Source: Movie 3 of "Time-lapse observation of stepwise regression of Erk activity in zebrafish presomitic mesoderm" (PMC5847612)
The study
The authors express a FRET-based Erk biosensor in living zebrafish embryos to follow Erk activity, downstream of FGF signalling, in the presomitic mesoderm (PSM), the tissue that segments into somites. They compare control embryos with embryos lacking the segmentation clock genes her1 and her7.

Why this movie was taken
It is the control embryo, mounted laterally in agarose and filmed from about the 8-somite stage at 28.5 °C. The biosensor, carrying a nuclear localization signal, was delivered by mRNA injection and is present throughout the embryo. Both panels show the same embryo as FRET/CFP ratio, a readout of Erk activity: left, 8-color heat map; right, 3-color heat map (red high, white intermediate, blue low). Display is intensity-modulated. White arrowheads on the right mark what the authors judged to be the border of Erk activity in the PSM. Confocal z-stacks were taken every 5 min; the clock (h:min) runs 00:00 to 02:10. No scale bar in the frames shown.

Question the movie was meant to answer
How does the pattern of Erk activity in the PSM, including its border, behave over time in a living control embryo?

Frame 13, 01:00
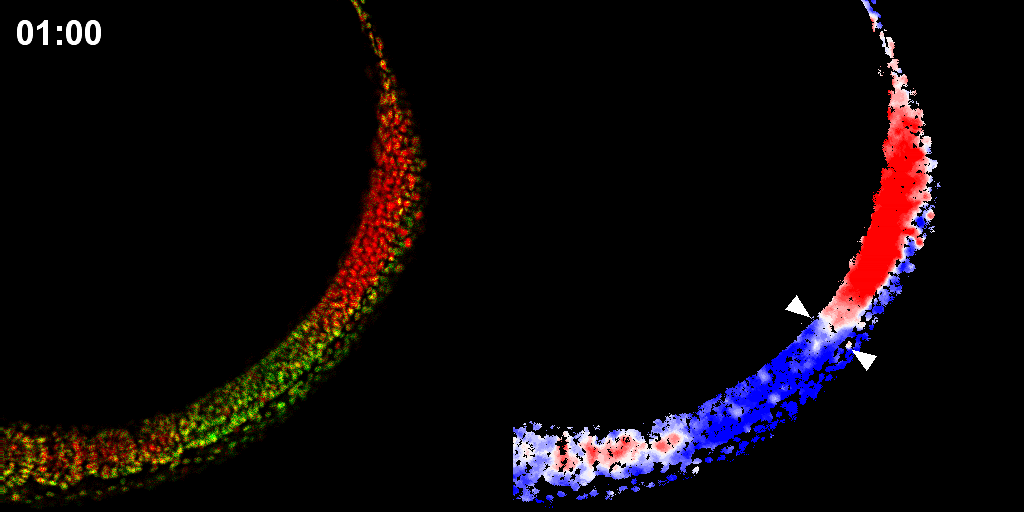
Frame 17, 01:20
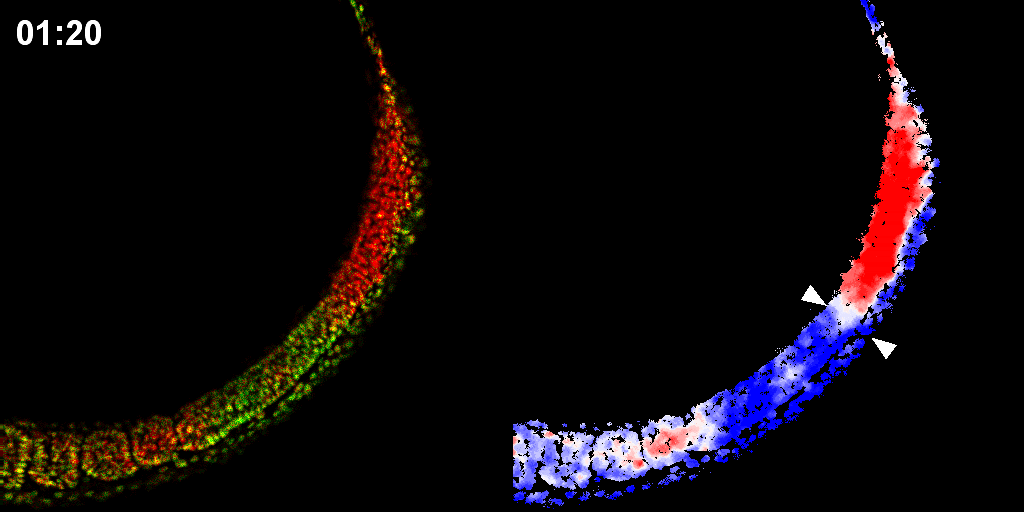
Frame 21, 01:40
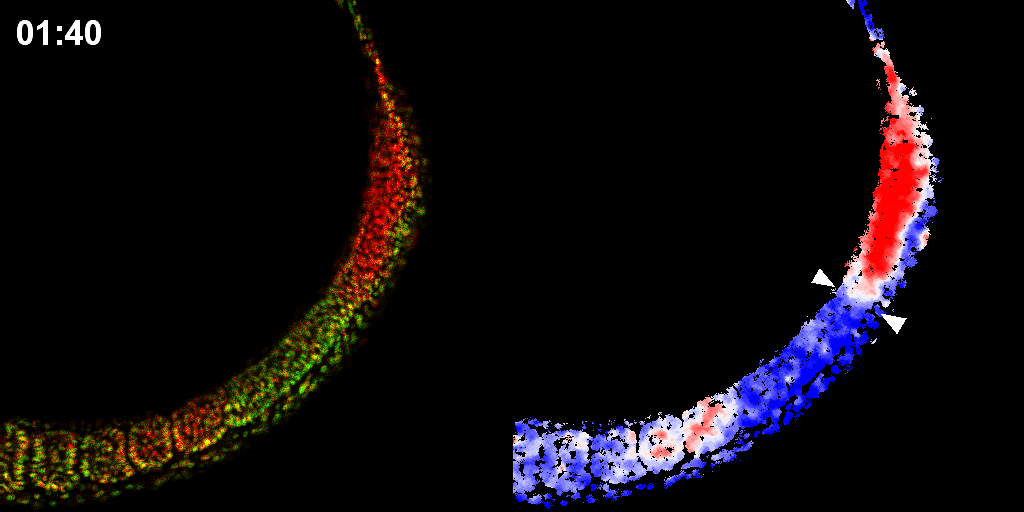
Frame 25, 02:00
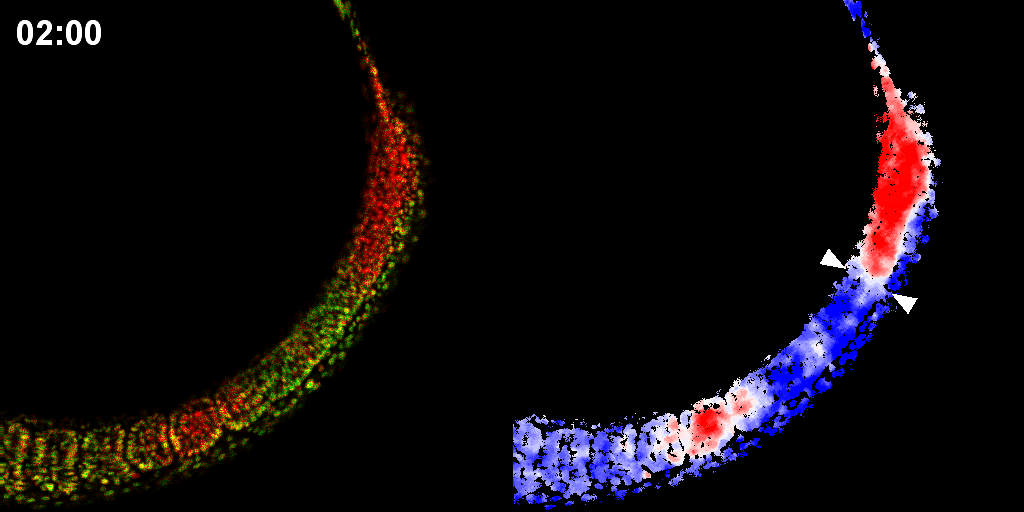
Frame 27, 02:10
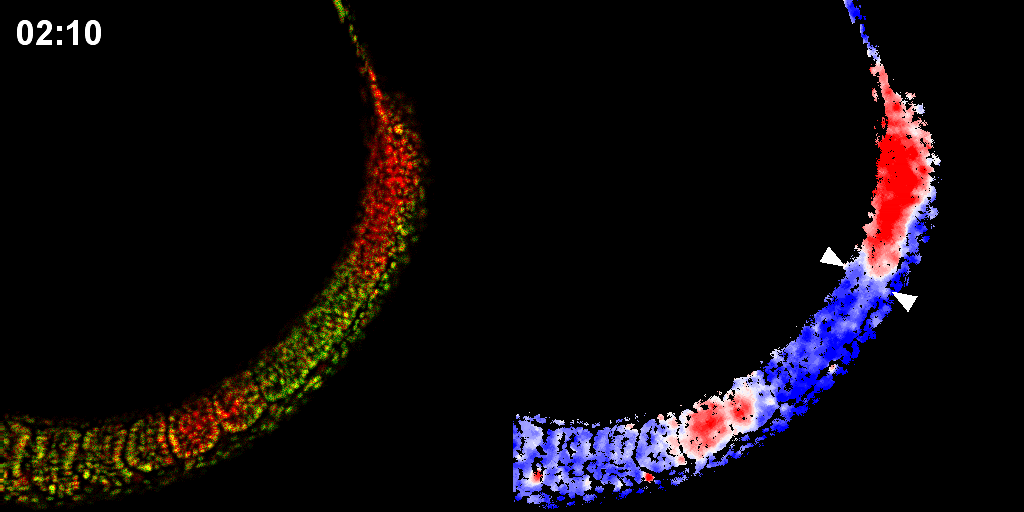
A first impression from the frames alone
Small groups of already-off PSM cells briefly regain intermediate Erk, at least twice. Seen in frames: a compact patch brightens from about 01:05. It is strongest near 01:10-01:20 and its remnant lingers to about 01:30-01:35, drifting slowly headward with the tissue. A second patch, more tailward, brightens around 01:45-02:00 in cells that read low at 01:30, then largely fades. Weaker spots are visible in the low zone near 00:15-00:25. Inference: allowing for headward drift, the two main patches are separated by very roughly one block length of tissue and about 40 minutes, so they may follow the border at a fixed distance. Erk-off would then be a state that can be briefly reversed at a particular PSM level, for example by local ligand, feedback release or a segmental prepattern. Mitosis is a competing explanation, because FRET kinase sensors can respond to mitotic kinases and a nuclear sensor is disturbed when the envelope breaks down. A multi-cell patch lasting 20 minutes or more fits a single division poorly.

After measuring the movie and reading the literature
ERK sensor briefly rises in switched-off tissue
In one living zebrafish embryo, two narrow bands of tissue that had already lost Erk activity on their way to becoming body segments showed a partial rise in the Erk sensor for about 20-30 minutes and then fell again; the authors' own plot shows both bands, but their text does not mention them, and whether Erk itself caused the rise is untested.

As zebrafish presomitic mesoderm (PSM) matures, it leaves a tail-side zone of high Erk, crosses a border, stays low, and switches Erk on again near the newly forming somite. The first reader noticed pale patches in the low stretch and asked whether off cells briefly come back on.

First, what is missing. No inhibitor was applied during a patch, and no phospho-dead sensor, ppERK stain, separate channels or raw stacks are available. The cause is therefore untested.

The patches are real features of the movie. I followed the tissue, which drifts headward by about 1.2 px per frame. Patch A's tissue was at the border at the start, fell to about 0.18 on a scale where 1 is the border level, rose to 0.79 at 01:10 and was near 0.1 by 01:50. Patch B's tissue began high, fell to 0.06-0.10 by 01:20-01:35, rose to 0.77 at 02:00 and was back to 0.34 when the movie ended. Thus 2 of 2 bands had switched off before rising. Both appear in the other colour map. They are bands 21-32 px long; about half (A) and up to 88% (B) of nucleus-sized tiles rose.

Erk return is the leading reading, at about even odds. Against it, brightness rose about 15% with the ratio, so other cells entering the plane remain possible, although sharpness shows no step. The low-zone baseline also rose. The same laboratory found M-phase signals of this sensor type that survive a MEK inhibitor in blastulae. A band lasting 20-30 min fits single divisions poorly, but a cluster is not excluded.

The idea of one patch per segment is weak. Spacing resembles one somite, but the events are about 40 min apart while border steps come every 24-30 min, the lag to the border differs, and the predicted earlier patch is absent.

There is no clean repeat in 5 movies opened. Movies 4 and 7, apparently one control embryo, have pale patches on a rising baseline. The clock-deficient low zone looks clean but is clipped, so I claim no clock dependence.

The source paper plots the finding without comment: Fig. 2b shows two pale islands at matching times and places, after heavy median filtering. Text and supplement treat the border. The nearest paper opened, PMC6337290, describes the later somite activation, not this. What is left as new is a single-embryo lead: two tracked bands that go low, rise partly and fall.

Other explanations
1. Segment-linked reactivation at a fixed distance behind the border (first reader). For: spacing resembles one somite by an inferred scale. Against: n = 2; about 40 min apart while intervals between border steps are about 24-30 min; five marked steps in Fig. 2c against two patches; lag to the border differs (72-75 against 85-88 px); predicted earlier patch absent. About 0.08, a subset of the Erk explanation.
2. Mitosis or Cdk1 phosphorylation of the sensor. For: the same laboratory reports a Cdk1 consensus in the sensor and patchy M-phase signals that survive a MEK inhibitor, in blastulae; could explain A's bright core. Against: half or more of a band of tiles rises together for 4-6 frames, without loss of nuclear brightness. A cluster of late-G2 cells is not excluded. About 0.17.
3. Different cells entering the imaged plane. For: brightness rises with the ratio, z handling not visible, thick section. Against: texture tracks smoothly, no sharpness step. About 0.2.
4. Smoothing or display noise, including the baseline rise. Against: a lasting material-frame band in both maps and in the filtered kymograph, with low flanks. About 0.08.
5. Laggards that never switched off: rejected by tracking in 2 of 2 patches.

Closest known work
Nearest, opened: PMC5847612 (source): Fig. 2b plots the two islands, undescribed. PMC6337290 (opened at passages): same laboratory and sensor type; transient ERK activation during S0-SI-SII, further headward, and M-phase patches resistant to a MEK inhibitor in blastulae; no PSM reactivation in the passages seen. PMC7615346 (opened at passages): Cdk1 off-target activity of the Erk-KTR and mitotic erasure, earlier stages, a drop in signalling rather than a rise. What is left as new: only that tracked tissue, already past the border and low, rises and falls again before the known somite-level activation. Abstracts only: PMC10102234, PMC6063364, PMC6361423 (38 and earlier searches). Later clock and ppERK oscillation work was searched for but not retrieved, so absence in print is provisional.

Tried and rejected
Stragglers from the border: rejected in 2 of 2. Colour-map clipping: both bands in the 8-colour map. Sharpness step: none at onset. Came out against the reading: third event at the same spacing, absent; brightness rose with the ratio; baseline rose; lag to the border not constant; no clear repeat elsewhere. The transient detector found A and B as the largest events inside the main movie's low zone, with smaller bumps of 0.29 and one of 0.39 beside A; edge events at the somite-level band were also flagged, in Movie 5 mostly these, so it is not a clean count. Drift in other movies is less reliable.

